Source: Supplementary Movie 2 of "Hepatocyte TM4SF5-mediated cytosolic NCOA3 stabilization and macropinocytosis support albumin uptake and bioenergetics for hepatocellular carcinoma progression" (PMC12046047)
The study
The authors use human liver cancer cell lines with or without the four-transmembrane protein TM4SF5 to ask how it affects cell-edge shape, uptake of extracellular albumin, energy metabolism and migration under different nutrient conditions.

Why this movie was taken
It is the control in a set of three live movies. The cells are Huh7 hepatoma cells with TM4SF5 knocked out by CRISPR-Cas9 (control, no TM4SF5 put back); the companion movies show the same knockout cells carrying wild-type or A132V mutant TM4SF5. Cells were plated on collagen I and transfected for 24 h with pEGFP-AKT-PH (green), a GFP-tagged AKT PH domain that binds the lipid PIP3 at the plasma membrane. Single green channel, one panel, confocal, 37 °C. The movie legend says serum-free medium; the main text says imaging began immediately after albumin was added to glucose-containing serum-free medium. The text gives 15 s intervals for 20 min for this experiment; whether this file covers all of it is unsure. No clock or scale bar is visible in the frames supplied.

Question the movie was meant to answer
How do the cell edge and the green probe there behave over time in cells lacking TM4SF5?

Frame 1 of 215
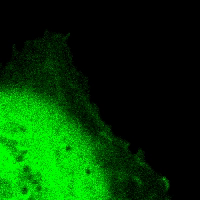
This Huh7 cell without TM4SF5 has spread on collagen I, with a thick cell body and a thin lamella that ends in a ragged margin with short, pointed projections. In such cells, PI3-kinase acting downstream of growth-factor receptors and integrins makes PIP3 in the plasma membrane, and PTEN and 5-phosphatases remove it. PIP3 helps recruit AKT and Rac activators, which favour branched actin growth, ruffling and, when ruffles close, macropinocytosis of fluid and albumin. The AKT-PH probe moves from cytosol to membrane where PIP3 rises (it also binds PI(3,4)P2), so the movie asks whether the edge protrudes, ruffles and gains probe without TM4SF5.

At the start, most probe appears cytosolic: it fills the cell body, while the lamella is dim, largely because it holds little cytosol. Most of the margin shows only slight enrichment. The exception is a rounded tip of the lamella, where the probe forms a bright arc, with a weaker short streak behind it; this could be local PIP3 or simply folded membrane, which also adds signal. The round, probe-free spots in the cell body are probably lipid droplets, common in Huh7 cells, or vacuoles. One frame cannot show whether the projections are advancing or are retraction remnants.

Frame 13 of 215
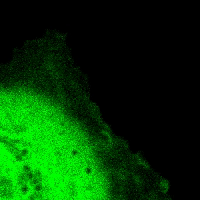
The cell is remodelling its margin in place: the edge turns over but gains no clear ground. The slender spikes on the upper lamella shorten or disappear and the small projection nearer the tip flattens, so these look more like short-lived filopodia or retraction fibres being taken back than advancing protrusions.

The bright arc at the lamella tip first bends into a hook, then fades to a dimmer, rounded patch, and the streak behind it also weakens. Meanwhile a curved line of probe sharpens just behind the margin midway along the lamella. This is probably small ruffles folding and relaxing, with or without brief PIP3 rises; the probe alone cannot separate the two. The file repeats each image, so this spans only about two time steps, perhaps 30 s.

In the cell body, one probe-free spot drifts toward the lamella while its neighbour barely moves, which suits individual organelle transport. Most probe remains cytosolic.

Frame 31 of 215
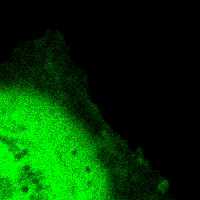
The cell keeps turning over its edge locally without moving it forward. The curved line of probe midway along the lamella shortens over these roughly three time steps to a small spot, which stays in the same place. A ruffle relaxing down to a fixed fold, or a PIP3 patch shrinking to a small site, would do this, so the spot may mark a lasting structure just behind the edge. Farther toward the tip, a low bump on the margin extends into a small knob in the first step and then holds, with a weak bright spot behind it, probably a small actin-driven protrusion that does not spread into a broader one.

At the tip, the patch rounds up, and its centre looks slightly dimmer than its rim, though hardly beyond the noise. This could be a curled ruffle or a cup seen from above, the geometry that can precede macropinocytosis, but it stays at the margin and no vesicle leaves it, so uptake is not shown. The upper margin smooths slightly, and the cell body, still full of cytosolic probe, changes little.

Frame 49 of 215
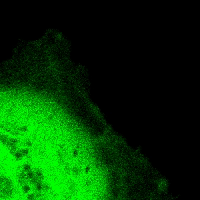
The cell takes back one small protrusion while its upper lamella creeps outward slightly, so the margin still gives and takes locally instead of advancing as a broad front. The knob toward the lamella tip narrows to a point and then to a short stub over about three time steps, and the weak spot behind it fades. This suits actin assembly there losing to disassembly and membrane tension.

The rounded patch at the tip keeps its place and dims gradually through the interval. No vesicle is seen moving inward from it, which favours a ruffle or cup relaxing over completed macropinocytosis, although one could have left the focal plane. Midway along the lamella, the small remnant spot holds for two steps and drops into the background only in the last, while a thin line of probe becomes clearer along the nearby margin. This is probably another slight fold or modest PIP3 enrichment.

The upper lamella's outer side bulges outward a little, with only a small, weak spot of probe near its top, so this slight gain comes without strong probe recruitment. Probe-free organelles in the cell body shift only slightly.

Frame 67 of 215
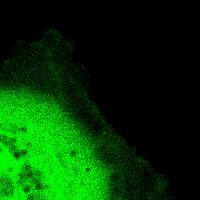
The cell pushes out one corner of its upper lamella while withdrawing the stub nearer the tip, so local gains and losses still do not add up to an advancing front. The outer shoulder of the upper lamella extends into a small angular point over about three time steps. Branched actin growth probably drives this, but the probe does not visibly concentrate there, and the weak spot near the lamella's top fades to a faint rim. Small protrusions here therefore seem not to need a strong PIP3 rise, although a weak one could be lost in the noise.

The stub flattens into a step as the margin beside it draws back. At the tip, the rounded patch keeps dimming in place and ends as a faint haze. A steady fade without movement fits a ruffle relaxing, PIP3 being dephosphorylated, or both, and again no vesicle is seen moving inward.

The probe line midway along the margin persists weakly, while most probe stays cytosolic.

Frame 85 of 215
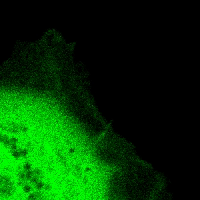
The cell puts out one slender spike midway along its margin, while the broader edge still makes no consistent advance. A short tip appears just beyond the margin in the first time step. By the last, a thin, straight line of probe runs from it back across the lamella, through the place where a faint spot lay before. This geometry suits a filopodium with its root, an actin bundle embedded in the lamella, or a narrow membrane fold. AKT-PH does not label actin, so the line shows extra membrane, local PIP3, or both.

On the upper lamella, the angular point sharpens mainly because the margin beside it draws inward, so it now looks less like active protrusion than the last note suggested. The slight hollow above the new spike fills a little, and the old stub's step smooths away.

The tip patch remains a dim haze with no visible inward-moving vesicle. Most probe stays cytosolic, and the organelles in the cell body barely shift.

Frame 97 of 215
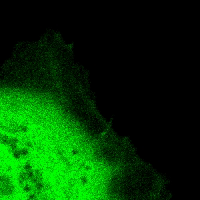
The cell lengthens its midway spike slightly and pushes out a small corner of margin just beside it, toward the lamella tip, over about two time steps. The spike's free end reaches a little farther and tilts upward, while the probe line behind it shortens to a brief streak near its base. A filopodium growing at its tip fits the longer end; the shrinking root suggests a membrane fold relaxing or local PIP3 falling. The new corner shows no strong probe enrichment, so this small gain again appears without clear PIP3 buildup.

On the upper lamella, the angular point draws back slightly, with a weak speck of probe behind it, which supports retraction there.

Behind the new corner, the thick, cytosol-filled cell body begins to bulge into the thin lamella. Within the body, a probe-free spot appears in the first step and then stays, while an older one nearby fades. These are probably organelles shifting through the focal plane. The new spot has no probe-rich rim and was not seen coming from the edge, so it is not evidence of albumin uptake.

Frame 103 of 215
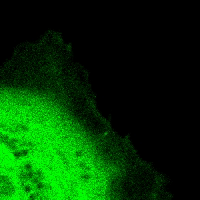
The cell keeps lengthening its midway spike and sharpens the corner beside it, over what is probably a single time step. The spike's free end is thin and faint but more upright and reaches slightly farther. Its tip advances while the margin beside it stays put, so this looks like a filopodium growing rather than a retraction fibre left by a withdrawing edge. The streak near its base condenses into one small bright spot. This could be the last of a membrane fold, a small PIP3 patch or a vesicle, but it has not moved inward, so it does not show uptake.

The neighbouring corner extends into a short point, without clear probe enrichment. On the upper lamella, the angular point blunts further, leaving the weak speck behind it, which strengthens the case for retraction.

In the cell body, probe-free spots shift and blur slightly, as organelles moving through the focal plane would, while the probe remains mostly cytosolic.

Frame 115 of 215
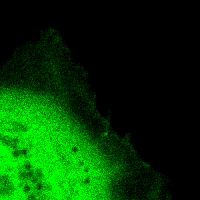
The cell advances its upper lamella tip slightly while finishing the retraction beside it, so exchange stays local. The tip extends mostly in the first of about two time steps, and the old angular point flattens into the margin as its weak probe speck fades. The new ground gains no strong probe enrichment, again suggesting that small actin-driven protrusion here needs no large PIP3 rise.

The midway spike stays upright and grows slightly longer, continuing its filopodium-like extension. Its base looks thicker with probe, and the small bright spot behind it stays put. A fixed filopodium root or membrane fold fits this better than an inward-moving endocytic vesicle. The neighbouring corner broadens from a point to a blunt knob, and a faint probe patch appears on the margin farther toward the other tip, where the haze dims.

The thick cell body bulges farther into the lamella behind the knob, while its border elsewhere holds, so cytosol is filling or thickening the lamella locally. In the body, one probe-free spot sharpens and drifts away from the edge while others come into focus, probably organelles moving individually.

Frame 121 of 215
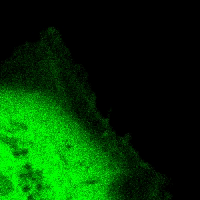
The cell holds its margin almost still over what is probably a single time step, while organelles deeper in the body keep moving. The small bright spot at the root of the midway spike dims to a diffuse haze in place, as expected if a membrane fold relaxes or a small PIP3 patch is lost. It is not seen moving inward, so uptake remains unshown, though a vesicle leaving the focal plane would also disappear. The spike itself remains, faint and upright, so it does not seem to depend on that spot. The neighbouring knob and the weak probe patch on the margin farther along persist, and the upper lamella tip only rounds slightly.

In the cell body, one probe-free spot shifts farther from the edge and fades, two small ones nearly vanish, and another becomes a streak. These are probably lipid droplets or other organelles moving individually and through the focal plane; the streak could be an elongated organelle or neighbours lining up.

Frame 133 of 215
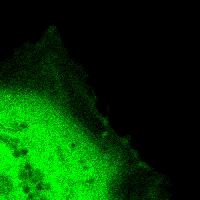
The cell reshapes its margin with several small, local probe enrichments, yet still shows no broad advance over about two time steps. The midway spike grows to its greatest length so far, and probe gathers into a distinct bright spot where it meets the margin. Probe at the base of a growing filopodium could mark local PIP3 or simply extra membrane; unlike the earlier small knobs, this protrusion is not probe-poor at its base. Deeper, at its root, the older bright spot sharpens again in the same place. A fixed fold or filopodium root moving slightly in focus, or a recurring PIP3 site, fits better than an endocytic vesicle.

At the top of the lamella, the probe forms a small bright spot in the first step that is gone by the next, as the blunt tip narrows to a point with little gain and the margin beside it draws in. The neighbouring knob holds and gains a little probe, and the patch farther along the margin becomes clearer.

Behind that stretch, the thick cell body bulges farther into the lamella. Within it, one probe-free organelle drifts slightly toward the edge and the streak shortens.

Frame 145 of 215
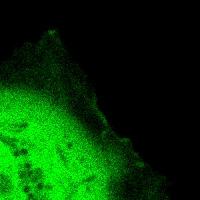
The cell loses its midway spike and pulls in its upper tip, so this interval is mostly small-scale retraction. The spike, at its longest when last seen, is gone after the first of about two time steps, so it collapsed or lifted out of focus far faster than it had grown. The spot at its root lasts through that step and only then fades, and the probe at its base spreads into a thin line along the straightened margin. A membrane fold or actin root could outlast the filopodium in this way, and the line could be slight folding or modest PIP3 enrichment.

The upper tip draws back mainly in the second step, just as a compact bright spot reappears there. Probe gathering during retraction favours membrane buckling over PIP3-driven protrusion, although local PIP3 could contribute. The neighbouring knob smooths, then squares into a corner, and the patch farther along the margin persists without visibly releasing a vesicle.

Behind these two sites, the thick cell body has bulged across nearly half the lamella's width. In the body, one probe-free organelle drifts away from the edge and the streak lengthens again, so its earlier shortening was probably a focus or orientation change.

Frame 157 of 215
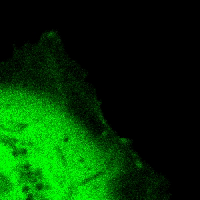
The cell keeps concentrating probe at a few fixed sites on its margin while the edge itself barely moves, over about two time steps. The corner near the former spike gains a small bright patch in the first step and extends only slightly. The patch farther along becomes more compact by the second, lying just inside the margin. Small folds or local PIP3 rises would both look like this, and neither patch travels inward as a detached vesicle.

At the upper tip, the compact spot spreads and dims as the margin draws back a little more, as a buckled membrane relaxing might. The lamella's outer shoulder puts out a thin point without clear probe enrichment, and the probe line midway along the margin weakens.

In the cell body, one probe-free spot moves steadily, roughly parallel to the edge. A short streak becomes a long, thin line only in the second step, probably a mitochondrion or other elongated organelle coming into focus, since growth that fast is unlikely.

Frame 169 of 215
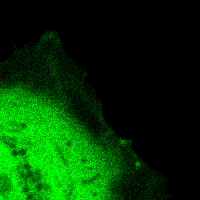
The cell keeps its probe-rich sites fixed and draws in the margin between them over about two time steps, without net advance. The edge between the squared corner and the patch farther along becomes more concave, so the corner now stands out more because its flank retracts than because it grows. Its own patch stays just inside the edge and brightens into a compact spot in the second step.

The farther patch also tightens into a small, bright spot, mostly in that step. Contracting membrane folds, focal PIP3 sites or forming vesicles could all look like this, but neither spot moves away from the margin, so uptake remains unshown. That both brighten together while the edge between them retracts favours membrane gathering there. Midway along the margin, the thin probe line and the faint remnant behind it fade, and the probe at the upper tip spreads into a dim cap, as relaxing folds or falling PIP3 would. At the back of the upper lamella, a slender spike stands clear of the margin.

In the cell body, the long dark line shortens and bends in the first step, supporting an elongated organelle shifting through focus. The probe-free spot stops its advance and moves back the way it came, mainly in that step.

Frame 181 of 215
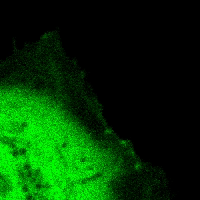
The cell gains ground mainly beyond the far probe spot, where the lamella bulges outward without clear probe gain, over about two time steps; the rest of the edge still makes no broad advance. At the upper tip, the rounded cap flattens and one corner then extends into a point, mostly in the second step. Probe gathers on the opposite shoulder, so this protrusion again does not coincide with enrichment.

Between the squared corner and the midway margin, a small probe spot appears in the first step, then broadens in place. It lies close to where the root of the earlier spike was, slightly nearer the edge, so the same membrane site may have become active or folded again. The bright spot farther along dims and spreads in the second step, with no detached vesicle seen moving inward; a relaxing fold or falling PIP3 fits better than completed uptake. The thin spike at the back of the upper lamella lengthens a little, but the margin beside it also retreats, so filopodial growth and a retraction fibre both remain possible.

In the cell body, one probe-free spot shifts away from the edge, while an elongated organelle near the lamella comes into clearer view.

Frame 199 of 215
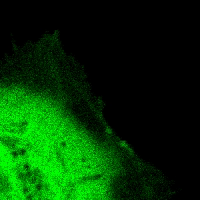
The cell pulls its squared corner back into the margin over about three time steps, while other stretches of edge move out a little, its largest gain of ground so far. The probe at the corner stays on the edge as a short oblique streak. The corner rounds in the first step and is nearly flat by the second, so the signal stays strong while membrane is withdrawn. That favours folding or buckling over PIP3-driven protrusion, though local PIP3 could add to it. The spot between this corner and the midway margin dims in the first step, then becomes compact again at the edge, while the bright spot farther along fades in place, again with no vesicle seen moving inward.

Midway along the margin, a low bump becomes a small knob mainly in the second step and holds, with only faint probe, so this small protrusion again lacks strong enrichment. The back and the far end of the lamella also reach out slightly, and the upper tip narrows as its shoulder signal fades.

In the cell body, the drifting probe-free spot nearly stops beside a faint elongated organelle, and a second elongated organelle near the lamella keeps its place.

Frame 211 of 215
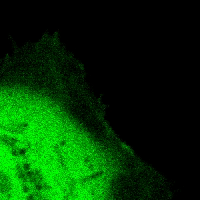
The cell remodels its midway knob into two slender spikes while letting most of its probe-rich sites fade, still without a broad advance over about two time steps. The spikes appear in the first step as the margin around them draws in, and in the second the outer one reaches slightly farther. Filopodia growing from the knob or retraction fibres left as its membrane withdrew are both possible, and neither gathers much probe. The far end of the lamella gives back the ground it had just gained.

The neighbouring spot shrinks to a point, then blends into a thin line along the margin, and the oblique streak thins and dims in place. Relaxing folds or falling PIP3 fit this better than uptake, as no vesicle is seen moving inward. A faint probe spot appears on the upper lamella's outer flank and persists. The upper tip becomes two-pointed.

Near the movie's end, this TM4SF5-lacking cell has shown restless local edge turnover. Its probe enrichments stayed small and local, though a few were bright and one site behind the midway margin kept returning, while most probe stayed cytosolic. Differences due to TM4SF5 require the companion movies.

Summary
In this TM4SF5-knockout Huh7 cell, actin assembly, membrane tension and adhesion to collagen probably set the edge, while AKT-PH reports PIP3, with PI(3,4)P2 (PMC12293965) and folded membrane also adding signal. The file holds 36 distinct images, each repeated, so its span is probably about 9 min (15 s steps), not the full 20.

At the start, most probe was cytosolic, with a bright arc at one lamella tip. The arc rounded into a patch within about 1 min and faded steadily to a haze by 3 min (frame 67), with no vesicle seen moving inward. A midway spike appeared by 3 min, lengthened until about 5.5 min (frame 133) while probe gathered at its base, then vanished within one step. Meanwhile, from about 3 to 6 min, the thick cell body bulged across nearly half the lamella's width in one stretch, then partly drew back and held. Probe patches beside that stretch brightened (frames 157 and 169) and mostly faded by 8.8 min (frame 211), when two new spikes stood midway.

Between the first and last images, the midway margin gained slightly, while the upper tip and a stretch toward the other tip lost ground. Gains and losses nearly cancelled once a small upward shift of the cell was allowed for, so the cell exchanged ground without advancing as a broad front.

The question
Without TM4SF5, this cell's edge kept making and withdrawing small knobs, corners and spikes, lasting from tens of seconds to a few minutes. AKT-PH appeared there as small patches, a few of them bright, and thin lines; no strong, continuous probe-rich edge formed. Frames 1, 67, 133, 169 and 211 show this.

The companion movies look different: the cells carrying wild-type or A132V TM4SF5 show curled, probe-bright ruffles around the body that change shape from image to image. Bright structures covered about 1.5% of the thin periphery here, against about 9% and 8% there. This is one cell margin per condition, with different cell shapes, so it agrees with less ruffling without TM4SF5 but cannot prove it. Without a membrane reference, PIP3 cannot be separated from folding, and albumin is not imaged, so uptake cannot be judged.

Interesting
1. Probe level and edge movement were nearly unrelated: moving margins, whether advancing or retracting, were no brighter than still ones. Small knobs advanced without enrichment, yet the longest spike gathered probe at its base (frame 133), and some retracting sites stayed bright (upper tip, frame 145; corner, frame 199). Folding could explain much of the signal, and small protrusions might need little PIP3. Confidence is moderate for the pattern, low for the cause. Test: ratio AKT-PH to a membrane marker, image actin, and add a PI3-kinase inhibitor.

2. Probe recurred near one midway site behind the edge, from frame 1 to 43, again from about 79 to 163 at the spike's root, and slightly nearer the edge from 175 to 205. An adhesion or actin root might hold a fold or PI3-kinase there. Confidence is high for the early recurrence, lower that the last spot is the same site, and low for mechanism. Test: co-image paxillin and actin with a PIP3-binding-dead probe.

3. The thick body bulged into the lamella just behind the stretch where two probe patches then brightened. Cytosol pushed by contraction, or a locally thickening lamella, might slacken and fold the nearby membrane. Confidence is high for the bulge, low for any link. Test: image volume in three dimensions, with and without a myosin inhibitor. An elongated, probe-excluding organelle stayed near the base of this bulge from about frame 121 to the end, so it is probably one object, perhaps a mitochondrion; a mitochondrial dye would tell.

